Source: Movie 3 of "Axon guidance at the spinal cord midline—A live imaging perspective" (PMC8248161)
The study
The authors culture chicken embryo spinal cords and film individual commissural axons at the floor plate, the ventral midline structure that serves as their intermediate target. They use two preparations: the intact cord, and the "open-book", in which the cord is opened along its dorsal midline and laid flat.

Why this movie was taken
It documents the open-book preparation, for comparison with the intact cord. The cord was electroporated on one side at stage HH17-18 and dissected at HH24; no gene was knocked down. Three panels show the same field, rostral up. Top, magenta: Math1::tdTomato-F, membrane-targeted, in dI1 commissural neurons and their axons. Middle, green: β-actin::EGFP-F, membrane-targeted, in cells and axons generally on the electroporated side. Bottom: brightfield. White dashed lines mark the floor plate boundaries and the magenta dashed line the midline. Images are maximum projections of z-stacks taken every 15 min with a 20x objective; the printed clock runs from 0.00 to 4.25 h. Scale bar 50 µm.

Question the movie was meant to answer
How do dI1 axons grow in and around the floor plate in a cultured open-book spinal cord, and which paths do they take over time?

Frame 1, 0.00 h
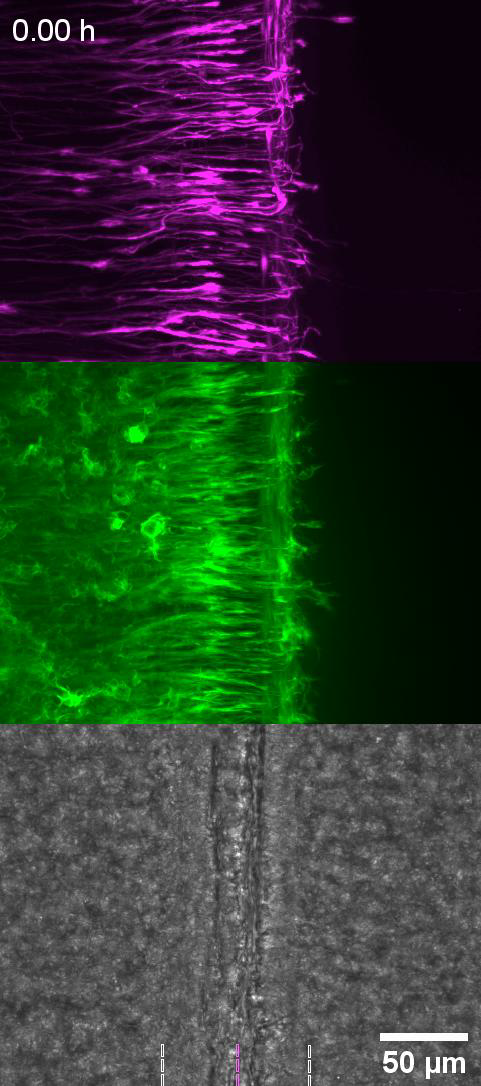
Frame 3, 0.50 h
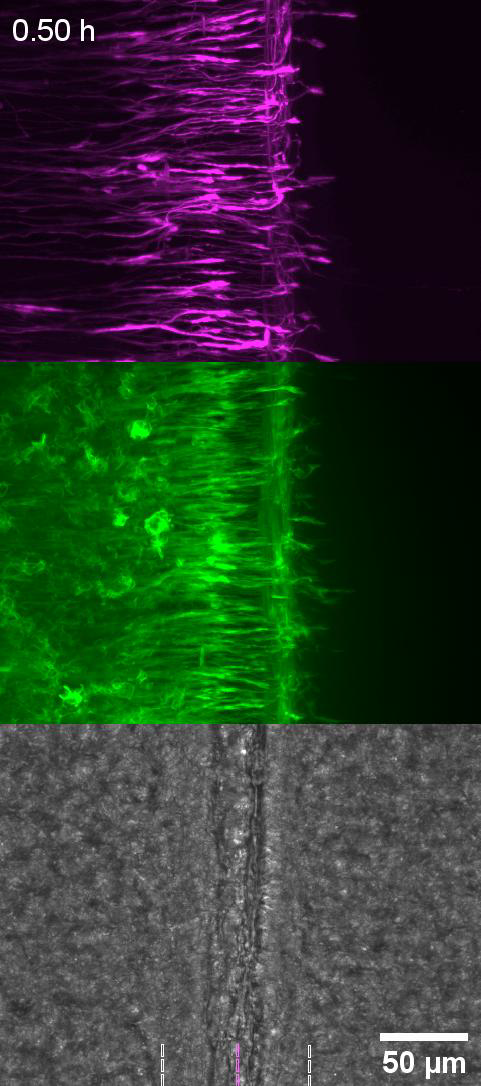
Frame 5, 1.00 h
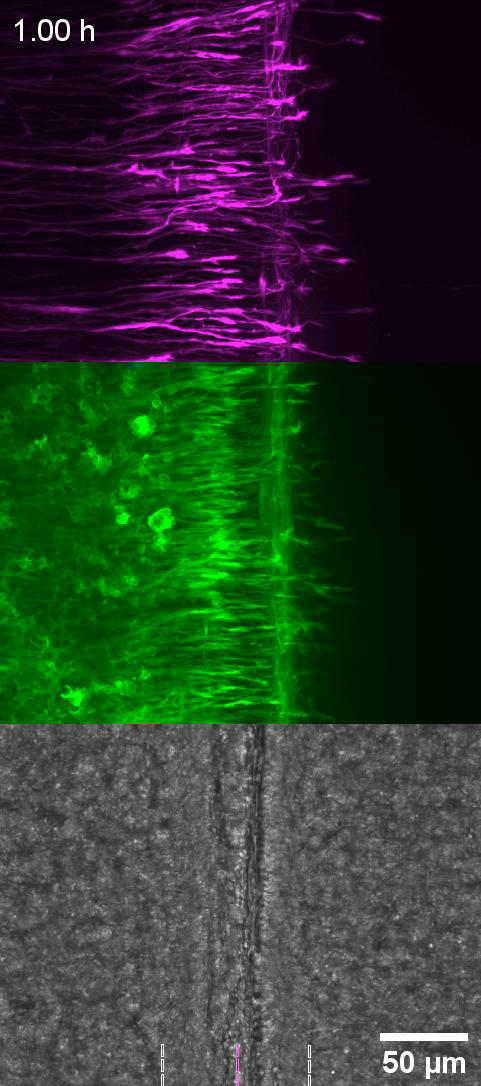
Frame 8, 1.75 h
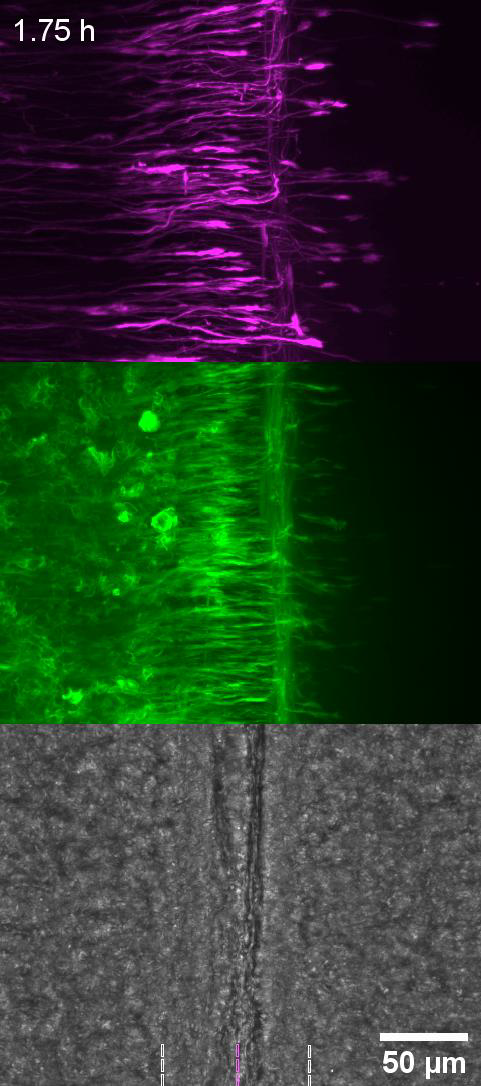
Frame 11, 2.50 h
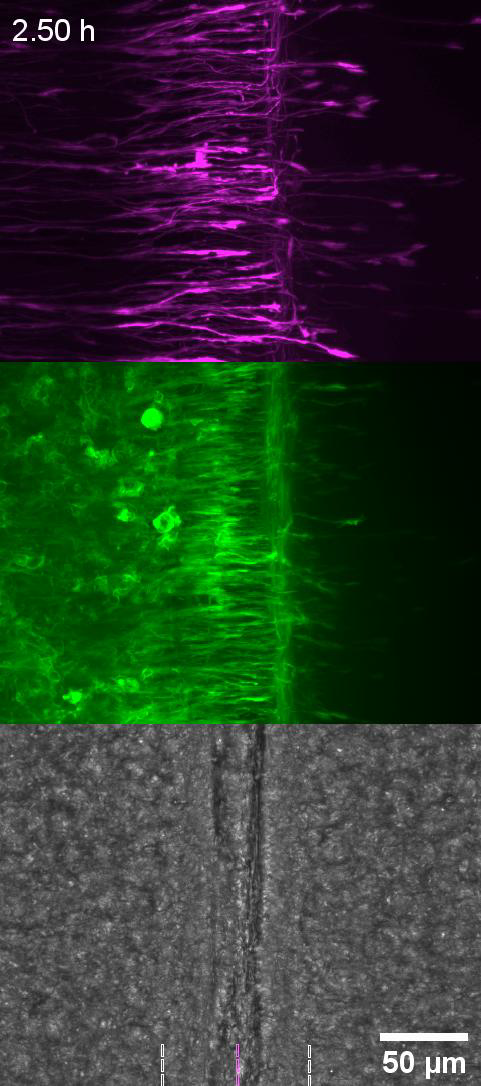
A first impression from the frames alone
One dI1 growth cone may run rostrally along a straight lane for about 120 µm inside the floor plate, the whole time short of the exit boundary. Seen: a spindle-shaped tdTomato-F-positive growth cone moves rostrally in nearly every frame from 0.25 to 2.00 h. A matching spindle reappears on the same line at 2.75-3.00 h, where constant growth would place it. If it is one cell, it covers roughly 120 µm at about 40-45 µm/h and strays only a few micrometres sideways. The notes treat these as separate episodes. Inference: this would be a stable early turn into longitudinal growth rather than brief sampling, so rostral guidance can be read in this open-book even while neighbours overshoot. Identity is uncertain at 2.25-2.50 h, where the spindle passes the bright bent axon.

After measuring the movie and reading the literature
Long headward run beside the existing axon tract
One nerve fibre tip glides about 145 µm headward in a straight line, most likely as ordinary growth beside a fibre tract that flattening the tissue has shifted over the floor plate, but its depth and its turn cannot be seen.

What cannot be tested comes first: there are no z-stacks, so the depth of the growth cone is unknown, and its turn is not in the field. One test also went partly against my reading. Before the growth cone arrives, its lane holds almost no persistent longitudinal signal, while the bundle a few micrometres lateral does. It therefore runs beside the visible tract, and I cannot show that it runs on it.

The run itself is real. One tdTomato-F growth cone was tracked in 14 of 14 frames from 0.25 to 3.50 h, 146 µm rostrally at 45 µm/h with 0.7 µm lateral scatter, after removal of drift. The doubtful frames at 2.25 and 2.50 h both contain a dimmer spindle where a fit made without them predicts it. One cell is the simplest reading, although a projection does not prove identity.

The interpretation, a stable early turn inside the floor plate, is not supported. It rests on a drawn exit line about 25 µm lateral. A static band of longitudinal axons already lies inside that line at x about 265-285. The source paper's Fig. 3d is this recording and labels the band the contralateral ventral funiculus; Fig. 3e-f shows it leaving the commissure plane and Fig. 4h a narrowed floor plate. Fig. 3h again shows longitudinal axons inside the exit line of an open-book. The growth cone is already longitudinal when it enters the field. Three other runs that I tracked in the band were also rostral, 4 of 4 in a hand-picked set.

In intact Movie 1 the line test finds rostral runs at 35-39 µm/h on the medial edge of the tract, at the exit, and nothing comparable deeper in the floor plate; at least three are visible. The open-book run is most simply that behaviour beside a displaced tract. This is inference, about 0.72. An actual early turn stays possible at 0.12, raised because the lane is slightly medial to the visible bundle. A ridge seen in brightfield may steer it; that is untested.

The nearest paper is the source, which counts 8% rostral turns in open-books. Precocious turning is known after Shisa2 loss in rodents. New here is only one growth cone's track, speed and straightness. I score it low.

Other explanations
(1) Premature rostral turn within the floor plate commissure, about 0.12. For: lane is about 25 µm inside the drawn exit, slightly medial to the visible band, with little static signal beneath it; 0 deep runs in intact Movie 1, so it is not routine there. Against: no turn seen (0 of 1); the band shares this position. (2) Growth along a physical ridge or groove wall as the main reason for the position, about 0.10, and possible as a contributor to the main reading: a dark brightfield line at x about 257-261 with a bright flank near 265 runs beside the lane. Untested: brightfield depth is unknown. (3) Two growth cones joined at 2.25-2.50 h, about 0.04; detected in 2 of 2 gap frames. (4) Not a dI1 growth cone, about 0.02; EGFP gave no help. (5) Drift or splice artefact, under 0.01.

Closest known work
Nearest: PMC8248161, the source (opened): same recording, band named as contralateral ventral funiculus, 8% rostral turns counted; left as new is only the track of one growth cone, its speed and its straightness. PMC5779225 (opened, passages): Shisa2 knockdown in rodent gives precocious anterior turning before or during crossing; differs as a perturbation with a visible early turn. PMC7775108 (opened, passages): chick open-book live imaging of straight versus exploratory growth cones, premature turning discussed; no long longitudinal run in the passages read. PMC10617602 (opened, passages): live imaging in intact cords, turning at the exit site. PMC3113314 (abstract only): MDGA2 needed for rostral growth.

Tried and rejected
Two cells joined at the bent axon: not favoured, spindle detected in 2 of 2 gap frames. Drift: too small. Unique event: rejected, three other rostral runs. Stable early turn shown by the movie: rejected, 0 turns seen. Following a visible axon already in the lane: not shown, little static signal before arrival. EGFP content of the spindle: uninformative. The Movie 1 line test saturates in both directions lateral to about 78 µm and scores 35.6 caudal against 40 rostral at 72 µm, so direction there cannot be read from it. An unbiased census of all longitudinal growth cones was not made.

